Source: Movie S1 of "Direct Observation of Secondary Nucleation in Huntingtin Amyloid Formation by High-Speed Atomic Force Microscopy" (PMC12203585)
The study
The authors use high-speed atomic force microscopy (HS-AFM), with bulk fluorescence assays and electron microscopy, to study how purified huntingtin exon 1 protein (HttEx1) with an expanded glutamine stretch assembles into amyloid, and what its N-terminal 17-residue segment (HttNT) contributes. No cells are present.

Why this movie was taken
It belongs to the experiments with ΔN15-Q44-HttEx1, which has 44 glutamines and lacks most of HttNT. Short preformed Q44-HttEx1 fibrils (seeds) were adsorbed on mica and imaged in liquid with 60 µM MBP-Q44-HttEx1 fusion protein cleaved by trypsin to release the truncated protein. The imaging is label-free, in tapping mode; colour shows surface height, brighter being higher. Single panel. The printed clock runs from 0 s (start of imaging) to 3880 s, about 20 s per frame over 195 frames. Scale bar 100 nm. A red arrow added by the authors marks a site of interest.

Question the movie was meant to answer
What happens on and around seed fibrils over time when the supplied protein lacks most of HttNT?

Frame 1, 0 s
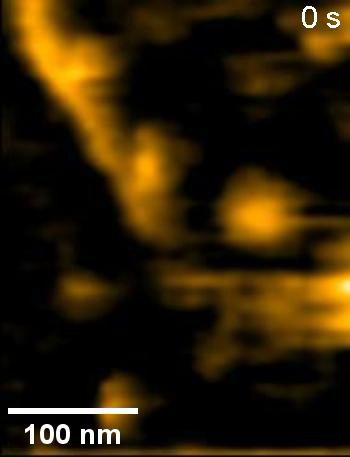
HttEx1 amyloid grows when soluble molecules dock onto a fibril and their glutamine stretches join its β-sheet core, with the flanking segments left outside. From other work, a seed can template addition at its ends, and its sides can also act as surfaces where new aggregates nucleate. HttNT, an amphipathic segment, is known to promote early self-association and speed nucleation. Here the seeds are made of Q44-HttEx1, but trypsin releases protein from the MBP fusion without most of HttNT. The experiment therefore asks whether the polyglutamine-containing remainder can still extend fibrils, or nucleate on and beside them, without that help.

At the start, a seed fibril more than 200 nm long, continuing beyond the field, lies on the mica and ends near the middle of the field. Its flank already carries raised bumps, which could be bound protein, a short side fibril or irregularity in the seed itself. Separate rounded particles lie nearby; height alone cannot tell whether they are oligomers, seed fragments or adsorbed MBP or trypsin. A taller, streaked assembly beyond the fibril's end is probably clustered seed or loosely held protein shifting under the scanning tip. This single frame is the baseline and shows no growth yet.

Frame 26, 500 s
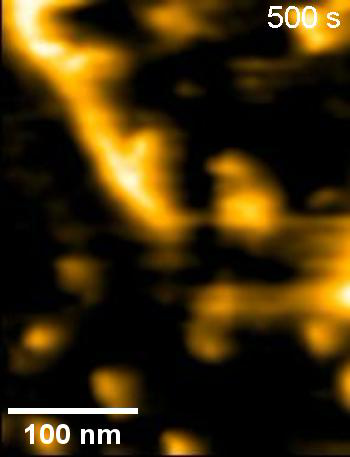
Over these 500 s the seed shows no lasting elongation. A faint extension beyond its end at 160 and 340 s is gone by 420 s, and the end now lies about where it began. This could be protein docking briefly without locking its polyglutamine into the β-sheet core, or loose material moved by the tip. Both flank bumps keep their places, the lower one now looking like a short spur at an acute angle to the fibril, so they are probably firmly attached rather than passing protein. They have not clearly lengthened.

The clearer change is on the mica, where extra rounded particles have settled away from the seed by 240 to 500 s, and the particle beside the fibril's end has gained a small protrusion. These may be released protein or small aggregates, but cleaved MBP or trypsin would look similar. Seed and particles alike look taller at 500 s, which suggests a shift in imaging conditions rather than fibril thickening.

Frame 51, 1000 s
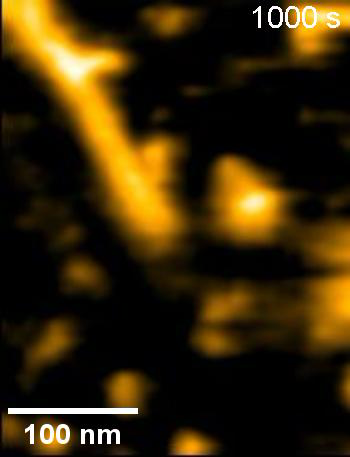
The seed still gains little lasting length, but its free end is not inert. A low, faint continuation roughly 20 to 40 nm long recurs beyond the end at 580, 760, 840 and 920 s, and only a trace remains at 1000 s. The full-height part of the fibril now reaches at most about 10 nm further, close to the drift and blur of the image. Truncated protein may be docking there repeatedly but rarely converting its polyglutamine into stable β-sheet, although a mobile fibril tip could look similar.

Both side spurs persist without lengthening. The upper one now makes a sharper fork, probably through better tip tracking, since the whole field lost height at 760 s and then recovered. A bump on the opposite flank at 840 s is gone by 920 s, consistent with brief, weak binding. The particles on the mica largely keep their places and none becomes a fibril, so the frames show no sign so far of productive nucleation away from the seed.

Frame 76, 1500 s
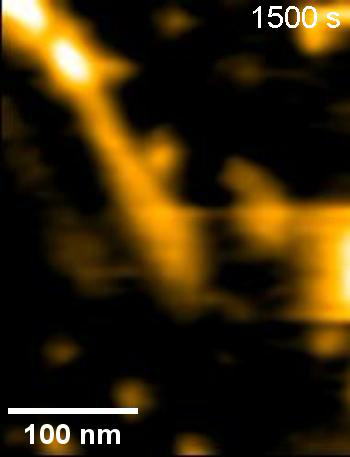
The seed now elongates in a way that lasts. Measured from the lower spur and from particles fixed on the mica, its free end reaches about 30 nm further than at 1000 s. It barely advances until about 1200 s, gains roughly 15 to 20 nm between about 1240 and 1400 s, and gains again by 1500 s. That averages about 0.06 nm/s, beyond drift. Truncated protein is probably adding to the end and converting its polyglutamine into β-sheet on the seed's template, which would mean that elongation does not require most of HttNT. The new stretch is lower and blurrier than the older shaft, so its tip may still be mobile or loosely packed. My earlier suggestion that docking rarely becomes stable no longer fits this interval.

Neither spur has lengthened, and no particle on the mica has become a fibril; several fade or vanish. Lengthening is therefore visible only at the end. The assembly beside the fibril smears intermittently from 1080 s, so it is probably loosely held material dragged by the scanning tip.

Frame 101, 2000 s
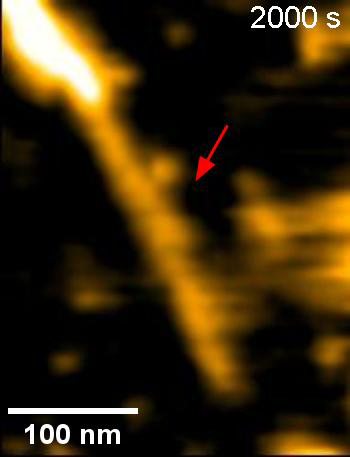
The seed elongates fastest in this interval, reaching about 75 nm further from the lower spur than at 1500 s. The mean rate rises to about 0.15 nm/s, but nearly all of it comes in two bursts. The end gains about 35 nm between 1500 and 1580 s, when a faint, sharply bent continuation at 1520 to 1560 s gives way to a firmer curved shaft. It then nearly stalls until about 1820 s, gains roughly 25 nm by 1920 s as the curved end becomes a straight, solid shaft, and barely moves afterwards. Probably, truncated protein docks as a mobile tip and then locks its polyglutamine into the β-sheet core, although a flexible tip settling onto mica would look similar.

The older segment beside the upper spur has become more continuously tall while the shaft below has not, so protein may be adding to its side, or an overlapping fibril may be present. The lower spur stays short, and the authors' arrow, present from 1900 s, marks flank beside it where no distinct new branch is yet visible.

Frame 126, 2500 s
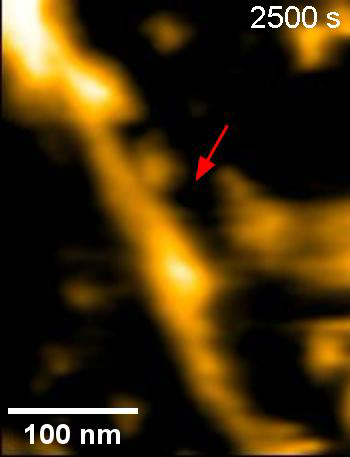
The seed keeps elongating, but with a long pause. Relative to the mica, its free end gains about 12 to 15 nm by 2160 s, stalls until about 2400 s, then advances to about 30 nm beyond its 2000 s reach by 2480 s. A faint, bent continuation lies ahead of the shaft at 2420 s before a firmer one fills that path, again fitting mobile docking followed by polyglutamine joining the β-sheet core. Material already lay on the mica ahead of the end, at the field's edge. The shaft runs into it by 2500 s, so the last apparent advance may be joining rather than growth.

The shaft also gains height and width about 75 to 90 nm past the lower spur from 2160 s, and keeps them. This site lies near the original seed end, so protein may be accumulating on its side there. Just beyond it, a low patch sits against the flank at 2140 to 2280 s and recurs at 2360 to 2480 s, probably flexible or loosely held protein returning to one place.

The older seed broadens too. By about 2300 s two ridges are resolved side by side, and by 2420 s the pointed upper spur has merged into a blunt mass. A second fibril may be lying along it. The lower spur and the arrowed gap have not changed.

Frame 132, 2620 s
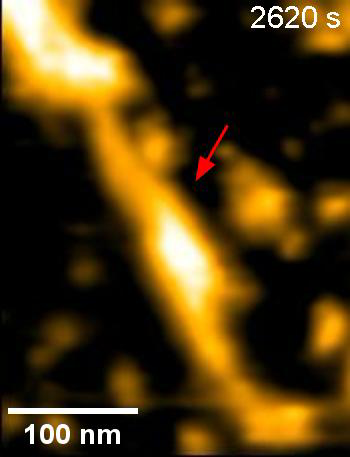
The fibril is now changing mainly along its sides, with no clear new elongation. Its thickened segment holds its place relative to the lower spur, but its tallest part spreads from about 30 to 60 nm along the shaft by 2620 s. Overall height also flickers between frames, so only part of that gain may be added protein. The older seed's two ridges also join across their gap from 2580 s, forming one broad, tall mass where the upper spur used to stand out; protein filling in between bundled fibrils would explain this.

On the flank just beyond the thickened segment, at the site of the earlier patch, low material reappears at 2540 s, blurs at 2580 and 2600 s and becomes a protrusion roughly 30 nm long by 2620 s. Truncated protein may be binding this side and starting a branch, but captured loose material would look the same.

The sample shifts by about 15 nm, mostly between 2520 and 2560 s, bringing the fibril's end further into view, where it meets a broad, angled mass; this is not measurable growth. The neighbouring assembly's smear resolves into separate particles, suggesting its loose material has settled, left or been tracked better. The lower spur stays short and the arrowed gap remains empty.

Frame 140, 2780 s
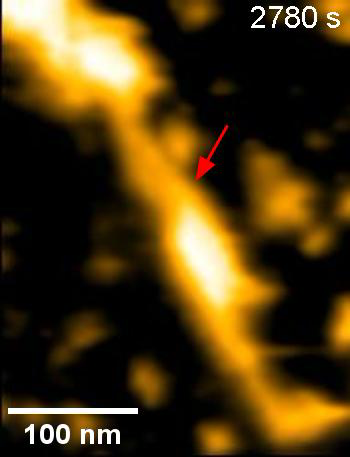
The side protrusion persists as a short, firmly attached feature, while the fibril shows no clear further elongation. It stays at the same place on the flank, beside the lower end of the thickened segment. It is low and blunt from 2640 to 2720 s, breaks into streaks at 2760 s, then stands taller and sharper by 2780 s. Its reach, about 30 nm, has barely changed once drift is allowed for. This persistence makes passing material less likely. Truncated protein may be nucleating a branch on the fibril's side, with a mobile tip that is only now becoming tracked or ordered, but the streaks and general height recovery mean one sharper frame is not proof.

The thickened segment fluctuates in height without lasting extension. At the fibril's end, the angled mass changes between blocky and tapered shapes, so it may be flexible or loosely held. The lower spur remains short; the arrow now touches the shaft only because the sample drifted.

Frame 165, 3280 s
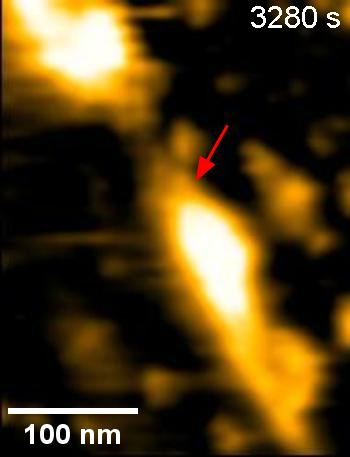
The fibril is accumulating material along its sides, most of all on the older seed, while the possible branch fails to grow. The short protrusion fades to a smear by 2860 s and leaves only a blurred stub at 2940 and 3040 s, so my suggestion that it was becoming ordered is weakened. It was more likely loose or mobile protein, some of which may have joined the flank.

The older seed broadens abruptly between 3080 and 3120 s, from about 75 to 105 nm across. The whole field also rises then, but when its height falls back by 3280 s the mass is still about 95 nm across, so much of the gain is probably real: aggregated protein docking, or fibrils bundling. The thickened segment bulges toward the protrusion's flank from about 2860 s. By 3280 s its tallest part, though fluctuating, is about one and a half times as wide as at 2780 s. Truncated protein may be layering or nucleating on the fibril's side, although clustering of preformed material is possible. The shaft between these masses looks lower, but the lower spur beside it dims at times too, so part of that is probably imaging.

At 3280 s, a rounded lobe abruptly lies along the distal shaft, where the angled mass no longer juts outward. That mass may have swung back, or an aggregate may have docked; one frame cannot establish growth.

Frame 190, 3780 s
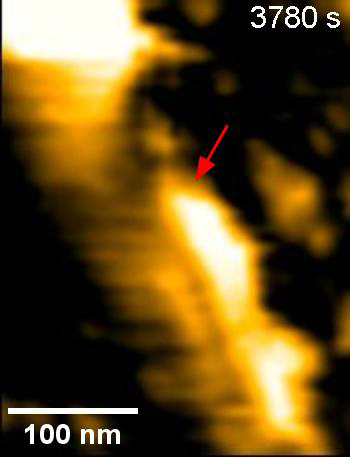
The older part of the seed, above the lower spur, remains the main site of accumulation, but it changes unevenly. Its tallest core goes from about 60 nm across at 3280 s to nearly 80 nm around 3540 s, shrinks to about 45 to 60 nm near 3700 s, and is about 80 nm again at 3780 s, running out of the field. The late broadening comes while the neighbouring assembly hardly changes, so a field-wide height shift does not explain it; a pointed projection also stands out from its flank from about 3700 s. Truncated protein is probably building up on the seed's side, through secondary nucleation or looser clustering, though captured aggregates or shifting material would look similar.

The shaft between this mass and the thickened segment looks faint and frayed, at about half its earlier height. The lower spur dims with it, so imaging beside tall masses probably contributes, though damage to the fibril cannot be excluded.

The lobe on the distal shaft has persisted for 500 s and stands taller, despite a dip at 3440 s. It is therefore firmly attached, probably a docked aggregate or the angled mass settled against the fibril. The thickened segment fluctuates and ends narrower than at 3280 s, so its earlier widening was not steady growth.

A streaked band spreads along one flank from 3440 s and is broadest at 3780 s. It could be flexible, loosely bound protein, but the tip failing to track down behind a taller fibril would look the same. No new end growth or resolved branch is visible.

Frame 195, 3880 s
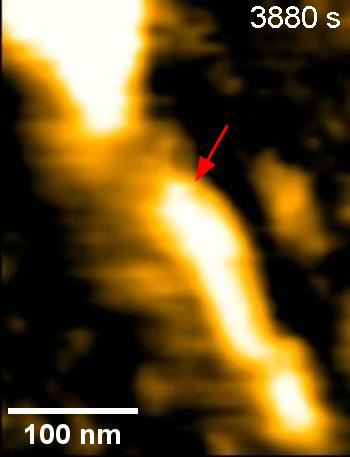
The tall accumulation on the older part of the seed spreads abruptly toward the growing end. Streaked material just beyond it rises by 3820 s, and by 3840 s a tapered mass has replaced it, about 50 nm further along, which then holds to 3880 s. That is over ten times the mean rate of end growth and several times its fastest burst, so protein converting one molecule at a time at a fibril end is unlikely. A loose aggregate of truncated protein has probably settled or bundled along the seed, although better tip tracking could expose material already there. A pointed projection on the mass vanishes in the same step, consistent with rearrangement.

The distal shaft loses height at 3820 s and recovers as a longer, smoother ridge, while its lobe shrinks and the flank streaks weaken; tracking probably contributed to all three.

Overall, the movie supports slow, intermittent end elongation without most of HttNT, plus side accumulation, but shows no sustained separate branch or new fibril on mica.

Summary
HttEx1 amyloid grows as soluble molecules dock on a fibril and convert their polyglutamine into its β-sheet core. From other work, fibril sides can also nucleate new aggregates (PMC11199967). Here Q44 seeds met protein lacking most of HttNT. Until about 1000 s the seed's free end showed faint, transient extensions and little lasting gain. Relative to fixed particles it then elongated by roughly 140 nm to 2480 s, averaging about 0.1 nm/s, but in bursts and pauses: about 30 nm by 1500 s, about 75 nm more by 2000 s, including some 35 nm within 80 s, and about 30 nm more before its tip met material already lying at the field's edge. Faint extensions often preceded firm shaft, probably mobile protein that then locked in.

Material also accumulated along the sides. A segment near the original seed end thickened from 2160 s and fluctuated afterwards. The older seed broadened from about 2000 s, showed two side-by-side ridges by about 2300 s, and its upper spur merged into a blunt mass. It widened abruptly near 3100 s, and spread again by 3840 s, which probably reflects aggregate docking, bundling or rearrangement. A flank patch recurring at one site from 2140 s became a protrusion at 2620–2780 s, then faded.

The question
The movie answers this partly. Protein lacking most of HttNT probably still elongates seed ends: the shaft reaches clearly further past the lower spur at 1500, 2000 and 2480 s than at 0 s. Material also builds up on fibril sides (2500, 3280 and 3880 s), but no sustained, separate branch is resolved, including at the authors' arrow, and no fibril forms on mica. Side growth therefore looks more like thickening, layering, bundling or clustering than branching. Without labels, added protein cannot be told from captured aggregates, MBP or trypsin, and tip tracking alters apparent height. One seed, with no HttNT-containing comparison here, cannot show how much HttNT contributes.

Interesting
1. Elongation began late and came in bursts. Slow trypsin release could explain the delay, while pauses could reflect misdocked protein blocking the end. I am fairly sure of the stop-and-go growth, unsure of its cause. Pre-cleaved protein, several concentrations and many fibril ends would test this.

2. The free end grew while the spurs did not. The spurs may lack a competent β-sheet end, be blocked by mica, or not be fibrils. I am confident of the difference but not its cause. Electron microscopy of the seeds, a different surface and added fresh protein would help.

3. Side material gathered at particular places, the older seed and a segment near the original seed end, rather than evenly. Seed defects, exposed HttNT on the seed or a seed–new-growth junction could capture protein. My confidence is moderate for the pattern and low for the mechanism. Seeds made without HttNT, differently labelled seed and monomer, and washout or gentler scanning would separate binding from tip effects.

